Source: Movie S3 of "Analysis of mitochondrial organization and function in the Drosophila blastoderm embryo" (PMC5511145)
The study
The authors use live imaging, photobleaching, photoactivation and inhibitors to examine where mitochondria are, how they move and what they do in early Drosophila embryos. At this stage nuclei divide beneath the surface without complete cell boundaries; each nucleus with its surrounding cytoplasm is called a "syncytial cell".

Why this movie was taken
To follow mitochondria near the embryo surface during nuclear cycle 12 in a living embryo with no drug or RNAi treatment described. Green is Mito-GFP (mitochondria); red is Histone2A-RFP (chromatin/nuclei). The large middle image is an apical section above the nuclei; the top and right images are orthogonal (depth) views. Coloured lines appear to mark the planes shown, the blue line being the level of the middle image, close to the surface. Confocal Z stacks had 1 µm sections. The printed clock runs from 0.0 to 13.5 min over 13 frames, roughly 1.1 min apart. Scale bars 10 µm.

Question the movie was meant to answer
How are mitochondria distributed in the apical region during the nuclear cycle, and does this change with time?

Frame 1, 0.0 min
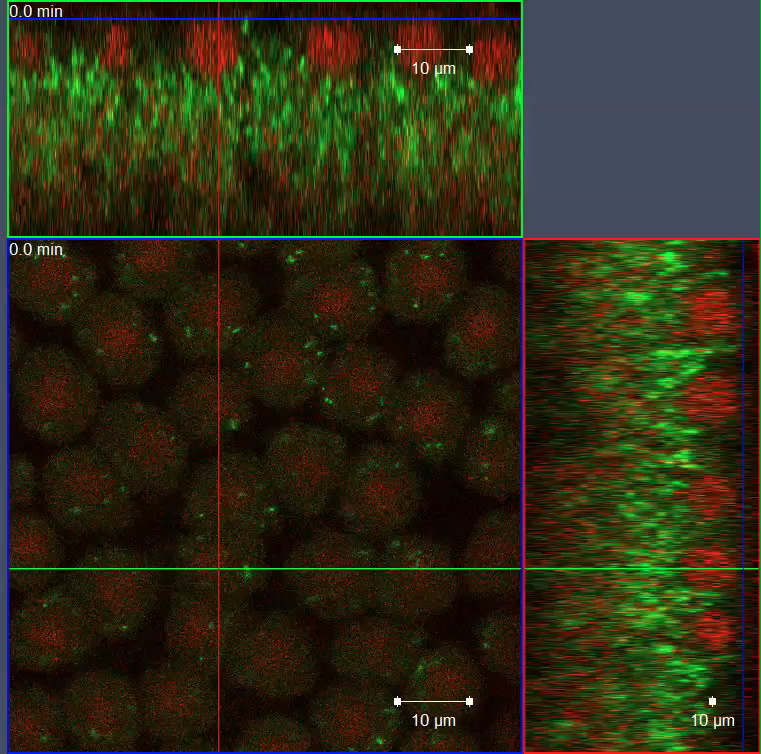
The Drosophila blastoderm is a syncytium: nuclei share one cytoplasm just beneath the plasma membrane, and each organises its own territory of actin, microtubules and organelles without a complete cell boundary. Other work shows that actin caps push the membrane over each nucleus into a dome, while centrosomes at the apical side of the nucleus send microtubules down around it, with plus ends pointing basally. Mitochondria can ride these tracks by kinesin and dynein, and they are inherited from the egg, so their placement determines how they are shared among dividing territories. The movie asks whether their exclusion from, or entry into, the apical cytoplasm changes over a nuclear cycle.

Now the embryo is probably in interphase of cycle 12, since Histone2A-RFP fills rounded nuclei with no mitotic plates or separating chromatids. The surface is formed of separate domes, and the signal-poor gaps between them are probably space outside the bulging membrane. Mitochondria are strongly polarised: the depth views show Mito-GFP concentrated in a thick layer below the nuclei, rising partly between them, while only scattered puncta reach the apical section, mostly near dome edges. This basal bias could reflect plus-end-directed transport or anchoring; one frame cannot distinguish them.

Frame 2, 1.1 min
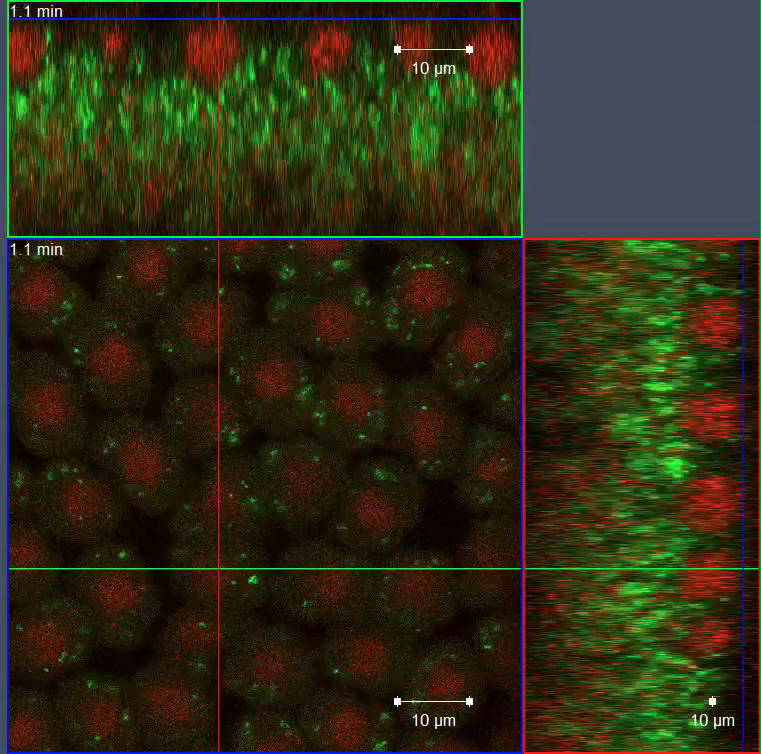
The syncytial cells remain in interphase, and their apical domes now occupy more of the surface: neighbouring territories nearly touch, and the gaps between them have mostly narrowed. In other studies, actin caps expand during interphase and spread the overlying membrane, so cap growth probably contributes. However, Histone2A-RFP in the apical section is also stronger and more sharply bounded, so the plane may be cutting slightly deeper into each dome, or the nuclei may sit slightly higher.

A few more Mito-GFP clusters appear around the nuclei, but the same ambiguity prevents calling this apical transport. The depth views still place most mitochondria beneath the nuclei, with some rising between them, so basal polarity persists. Individual puncta cannot be matched over 1.1 min, and their rearrangement leaves motor transport and cytoplasmic flow both possible. The nuclei have shifted together by roughly 2 µm while keeping their neighbours, which fits bulk cortical movement or embryo drift rather than independent migration.

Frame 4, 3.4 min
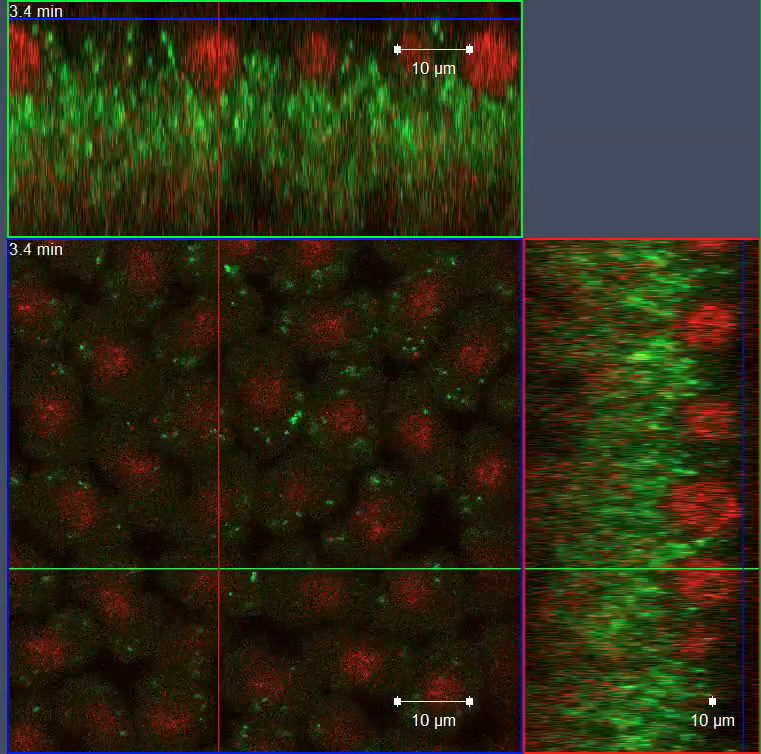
The syncytial cells are still in interphase or perhaps entering early prophase. Histone2A-RFP is becoming uneven within the apical profiles of several nuclei, with brighter off-centre patches where it was more uniform. In other studies, centromeric heterochromatin lies at the apical pole of these nuclei, so the patches could be that chromatin or the start of condensation. The nuclei remain rounded in depth, and a lower section of this same recording (companion Movie S4) shows them swelling from about 6.6 µm to 7.5 µm across since 0.0 min, as expected of nuclei importing protein and replicating DNA.

The domes spread further and close most of the narrow gaps, though a few wide ones persist; this fits continued cap expansion better than a single focal shift, especially as apical histone signal weakened at 2.2 min while the gaps stayed narrow.

Mitochondria show no steady apical build-up: puncta number fluctuates and remains low around the nuclei. At nuclear level, however, the lower section shows the mitochondria between nuclei thinning since 0.0 min, while the basal layer here keeps its overall brightness. Some have probably moved basally or been displaced as nuclei swell.

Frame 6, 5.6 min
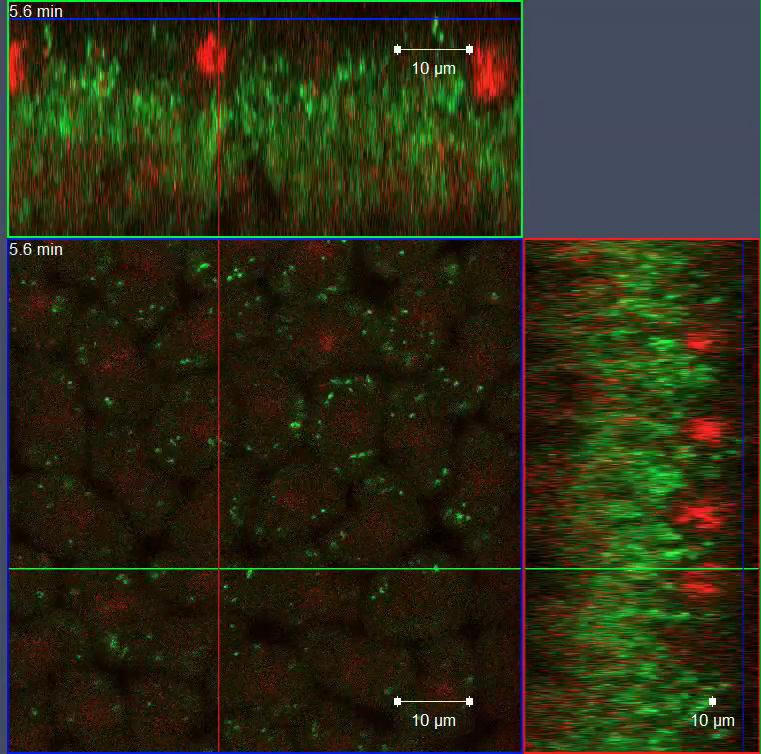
The syncytial cells have entered mitosis and reached metaphase, or late prometaphase. In depth, Histone2A-RFP changes from rounded nuclei at 4.5 min to compact, bright masses, some taller than wide. A lower section of the same recording (companion Movie S4) shows grainy, condensing prophase nuclei at 4.5 min and edge-on chromosome plates about 6 by 3.5 µm at 5.6 min, so the spindles lie roughly parallel to the surface. The change in every nucleus within about 1.1 min fits coordinated Cdk1-driven condensation in shared cytoplasm. As chromatin compacts, its top drops below the apical section, leaving only faint, diffuse histone signal there, perhaps unbound histone or out-of-focus light.

The domes now nearly fill the surface, separated by mostly thin, partly polygonal boundaries. In other studies, expanding actin caps meet and furrows form between spindles, which probably explains this packing.

Apical Mito-GFP puncta are about one and a half times as numerous as at 3.4 min and twice as numerous as at 0.0 min, often near dome edges. Mitochondria at nuclear level did not increase over the same time, so a deeper focal plane alone does not easily explain this. Most mitochondria remain in the basal layer, so entering mitosis has not abolished their polarity, even though the microtubules are presumably reorganising into spindles.

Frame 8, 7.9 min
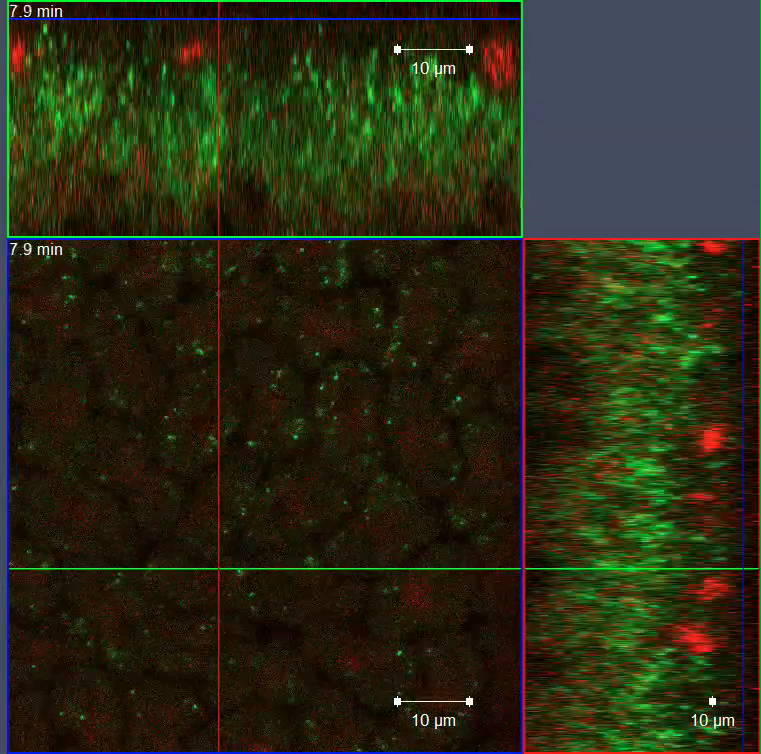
The syncytial cells have passed from metaphase into anaphase. Histone2A-RFP masses in the depth views are smaller by 7.9 min, and neighbouring masses appear where fixed sections cut separated chromatids. A lower section of the same recording (companion Movie S4) shows ragged but single plates at 6.7 min and, at 7.9 min, paired sister masses mostly about 5-6 µm apart, some still joined by trailing chromatin. Segregation therefore began between these frames across all territories.

The apical territories do not break up. Thin, dark boundaries still outline them at 7.9 min, many elongated or angular, although the section is dimmer and the outlines fainter than at 6.7 min. The surface is probably flatter and the furrows beginning to shorten; in other work furrows regress in anaphase as actin returns to the caps [PMC4359736]. A slightly shifted plane could also dim the section.

Apical Mito-GFP puncta peak at 6.7 min, more than twice the 0.0 min number, then drop by about a third at 7.9 min. Because the whole section dims, part of that drop may be optical. Most mitochondria remain in the basal layer, so their polarity survives chromosome segregation.

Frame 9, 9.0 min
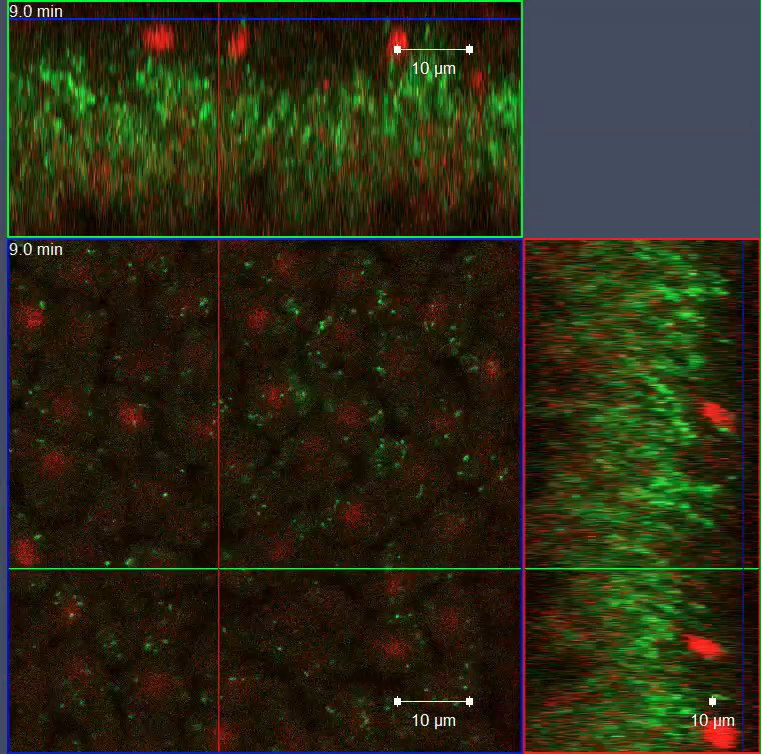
The syncytial cells have finished segregating chromatids and are in telophase, with daughter nuclei starting to re-form. In depth, Histone2A-RFP marks compact masses only about 3-4 µm across, several tilted, and the apical section again catches many small, soft-edged spots. A lower section of the same recording (companion Movie S4) shows single compact masses mostly 6-7 µm apart, nearly double the number of earlier nuclei. Some masses sit closer to the surface than before, so daughter nuclei may be rising, perhaps drawn by centrosomes and astral microtubules toward the cortex, although a small shift of embryo or focus could also bring them nearer.

The surface carries only irregular, partial boundaries as the mother territories are split between daughters; new caps are probably just beginning to form. The array has probably also shifted several micrometres in one direction, but the division scrambles the pattern too much to be sure.

Mito-GFP puncta return to nearly their 6.7 min number in the apical section, often in small clusters beside or between nuclei, so the fall at 7.9 min did not last. Most mitochondria stay beneath the chromatin, with some strands reaching up between nuclei. They do not rise as a population with the daughter nuclei.

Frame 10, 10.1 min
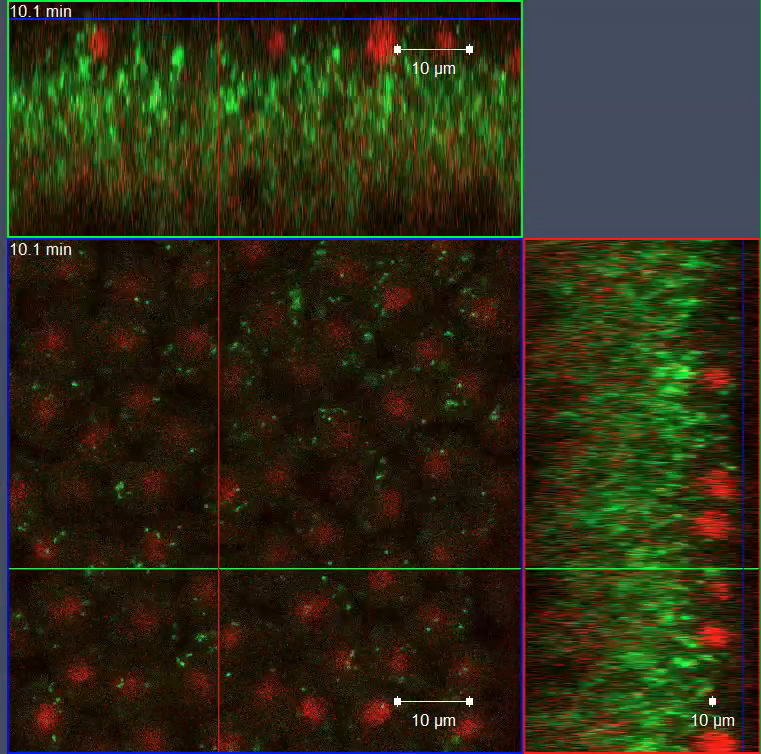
The embryo has probably entered early interphase of cycle 13, with daughter nuclei re-forming. In depth, the tilted, compact Histone2A-RFP masses of 9.0 min have given way to rounder, softer-edged bodies about 4 µm across, mostly lined up at one level just under the surface. This fits chromatin decondensing and taking up histone-bearing nucleoplasm as nuclear envelopes rebuild. The nuclei are spaced fairly evenly, about 7 µm between nearest neighbours, as astral microtubules and cortical actin would help arrange in shared cytoplasm.

The main event is a bulk movement: the whole array, with its mitochondrial clusters, travels about 9 µm in one direction in 1.1 min. Other studies describe nuclei streaming collectively along the embryo after anaphase [PMC8641897, PMC3813724], so this is probably that post-mitotic flow, though one frame pair cannot exclude drift of the embryo.

Faint haloes of apical cytoplasm already surround many nuclei, so new territories are probably starting to form, but they lack clear rims.

Mito-GFP keeps its basal layer, with some clusters reaching up between nuclei. Apical puncta remain near their mitotic number and are patchy. Mitochondria therefore move with the nuclei along the surface without redistributing apically.

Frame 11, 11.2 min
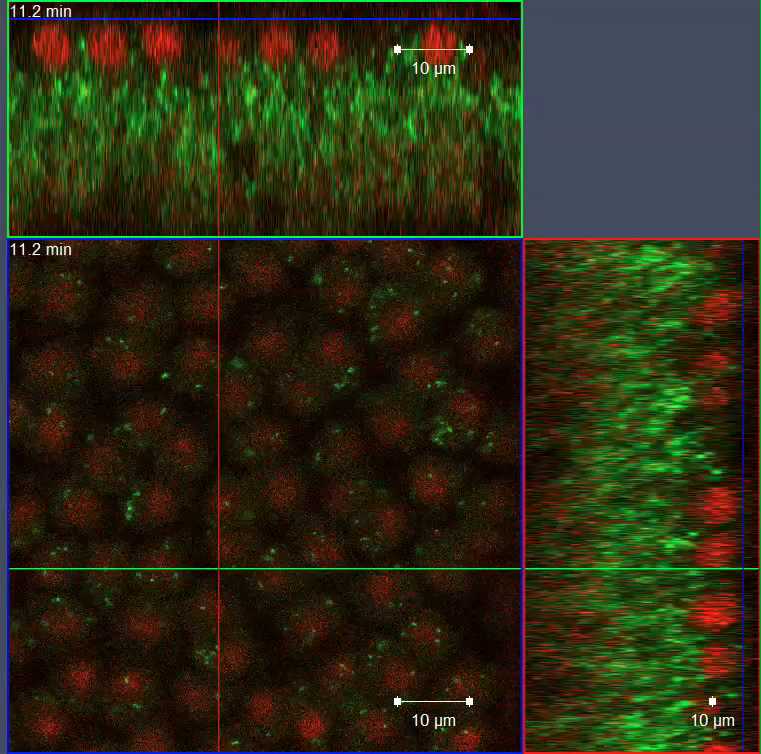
The embryo is now more clearly in interphase of cycle 13: daughter nuclei are swelling and each is rebuilding its own apical territory. In depth, Histone2A-RFP fills rounded bodies about 5 µm across, where they were about 4 µm and more compact at 10.1 min. This fits nuclear import and chromatin decondensation.

The faint haloes of 10.1 min sharpen into domes roughly 7-8 µm wide around single nuclei, separated by signal-poor gaps much like those at 0.0 min. Actin caps, which in other work assemble anew at the start of each cycle [PMC8410080], have probably grown around the daughters' centrosomes and pushed the membrane out again.

The array now moves back by about 3 µm, opposite to its travel between 9.0 and 10.1 min. A reversal with neighbours kept fits the return stroke of a post-mitotic cytoplasmic flow better than steady drift.

Mito-GFP remains mostly in the layer beneath the nuclei, with a few clusters rising between them. Apical puncta are slightly fewer and lie within or at the edges of the new domes. New domes therefore form without a mass entry of mitochondria, so basal polarity carries into the next cycle.

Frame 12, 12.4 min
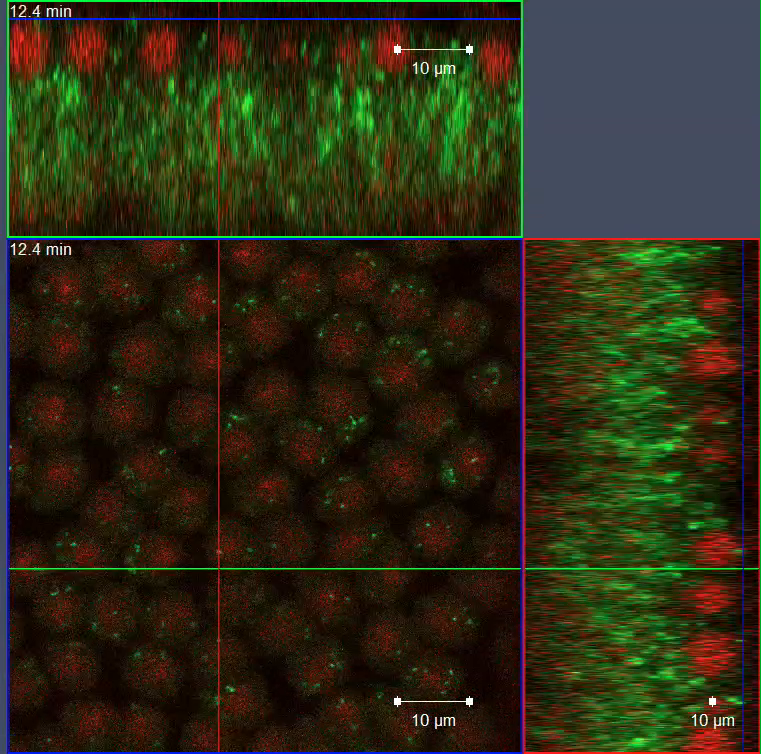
The cycle 13 syncytial cells have largely rebuilt their apical territories. Nearly every nucleus now sits inside a rounder, better-bounded dome about 8 µm wide, set off by signal-poor gaps, which fits further actin cap growth, though a slightly different plane could also sharpen the rims. Nuclei remain rounded in depth, with no sign of condensation.

The whole array moves about 6-7 µm further back, the same way as in the previous interval and opposite to its movement between 9.0 and 10.1 min, while nuclei keep their neighbours. Several Mito-GFP clusters, including one beside a nucleus and another ringing its dome, travel with the same nuclei, and the mitochondrial pattern as a whole shifts by the same amount. Nuclei and mitochondria thus move as one body. Other studies describe nuclei travelling and then returning after anaphase, a 'yo-yo' movement [PMC8641897]; this out-and-back course fits that better than simple drift, although the force is not visible here.

Apical puncta are fewer than at 11.2 min and most mitochondria stay beneath the nuclei. Clusters that keep their place beside a nucleus fit local retention; in the companion Movie S1, mitochondria photoactivated in one territory stay there over about 4 min.

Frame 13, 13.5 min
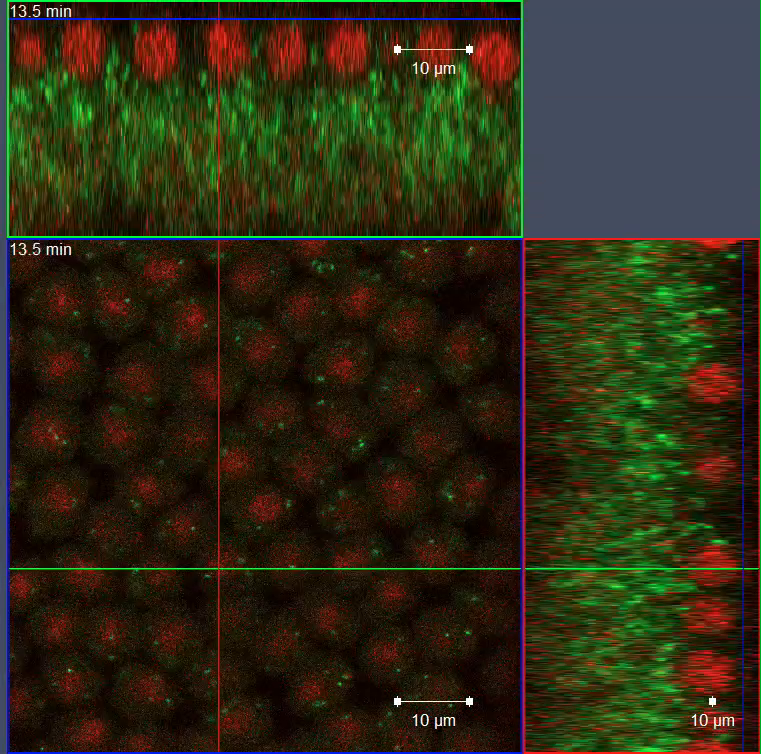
The cycle 13 syncytial cells are still in interphase, and their apical domes spread a little further. Neighbouring territories now crowd together and several gaps narrow, as in the previous cycle, which fits continued actin cap growth. Nuclei look larger and more even in the depth views; a lower section of the same recording (companion Movie S4) confirms slight swelling to about 6 µm across. The array moves another 2-3 µm the same way with neighbours kept, slower than before, so the return movement is probably ending and has largely undone the travel seen after telophase. This also changes which nuclei the fixed depth sections cut.

Apical Mito-GFP is sparser: the cluster beside one nucleus and another at a dome edge stay with their territories but shrink. These mitochondria may have moved basally, dispersed or left the thin plane.

Most mitochondria remain beneath the nuclei, with strands reaching up between them. From one interphase through division to the next, apical puncta roughly doubled and then fell back toward their interphase number, always a small part of the visible Mito-GFP. The apical increase is thus temporary and basal polarity is maintained, by transport, anchoring or both.

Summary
The blastoderm is a syncytium whose nuclei divide in shared cytoplasm. Actin caps, known from other work, probably shape the membrane dome over each nucleus. At 0.0 min the nuclei are in interphase 12, and most mitochondria lie in a thick layer beneath them, with some rising between. Domes spread and nearly close the gaps by 3.4 min as nuclei swell. Chromatin condenses at 4.5 min, forms metaphase plates at 5.6-6.7 min and has separated in anaphase by 7.9 min, when thin boundaries still outline the territories; a lower section of the same recording (Movie S4) confirms these phases. Small, tilted chromatin masses mark telophase at 9.0 min. By 10.1 min the whole array has travelled about 9 µm, with rounder daughter nuclei lined up under the surface, and from 11.2 to 13.5 min it moves back about 12 µm while neat cycle 13 domes form. The basal mitochondrial layer persists throughout. Motor transport, anchoring or exclusion from the apical cytoplasm could maintain it; the movie does not separate these.

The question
The movie answers this largely. Mitochondria are sparse in the apical region at every stage: puncta and small clusters lie near nuclei and dome edges, while the depth views keep most mitochondria beneath the nuclei. The amount does change. Counted puncta per apical section rise from about 80 at 0.0 min to 120 at 3.4 min, 170 at 5.6 min and 195 at 6.7 min, dip to 140 at 7.9 min, return to 190 at 9.0 min, and fall to about 105 at 13.5 min. The apical population thus roughly doubles through mitosis and then declines, without lasting enrichment. The dip at 7.9 min is a single, dimmer frame and may be optical. The slower rise and fall is harder to blame on focus, because at nuclear level (Movie S4) bright mitochondria thin by about half between 0.0 and 7.9 min, but flattening domes could still bring different cytoplasm into the section. This is one embryo, sampled every 1.1 min.

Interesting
First, basal polarity survives mitosis, when interphase microtubules are presumably rebuilt into spindles. Mitochondria may be anchored or sterically excluded rather than continuously transported. I am confident of the persistence, not the cause. Acute microtubule depolymerisation at each stage, with photoactivated mitochondria, would test it.

Second, nuclei and mitochondria travel together, out by about 9 µm between 9.0 and 10.1 min and back by about 3, 6 and 2 µm in the next three intervals. This resembles the 'yo-yo' movement described after anaphase [PMC8641897], so whole territories appear to be carried with their organelles. I am confident of the return and fairly sure of the outward step, where fewer features can be matched. Blocking cortical actomyosin while tracking both markers would test the force.

Third, apical clusters are uneven: at 11.2 min a few territories hold conspicuous groups while many hold almost none, and some clusters move with their nuclei by 12.4 min. This fits local retention, which the photoactivation in Movie S1 supports. It need not mean unequal inheritance, since the authors report equal sharing of photoactivated mitochondria between daughters (Movie S2). Following one apical cluster through mitosis would show whether the rare apical mitochondria are shared as evenly as the basal pool.

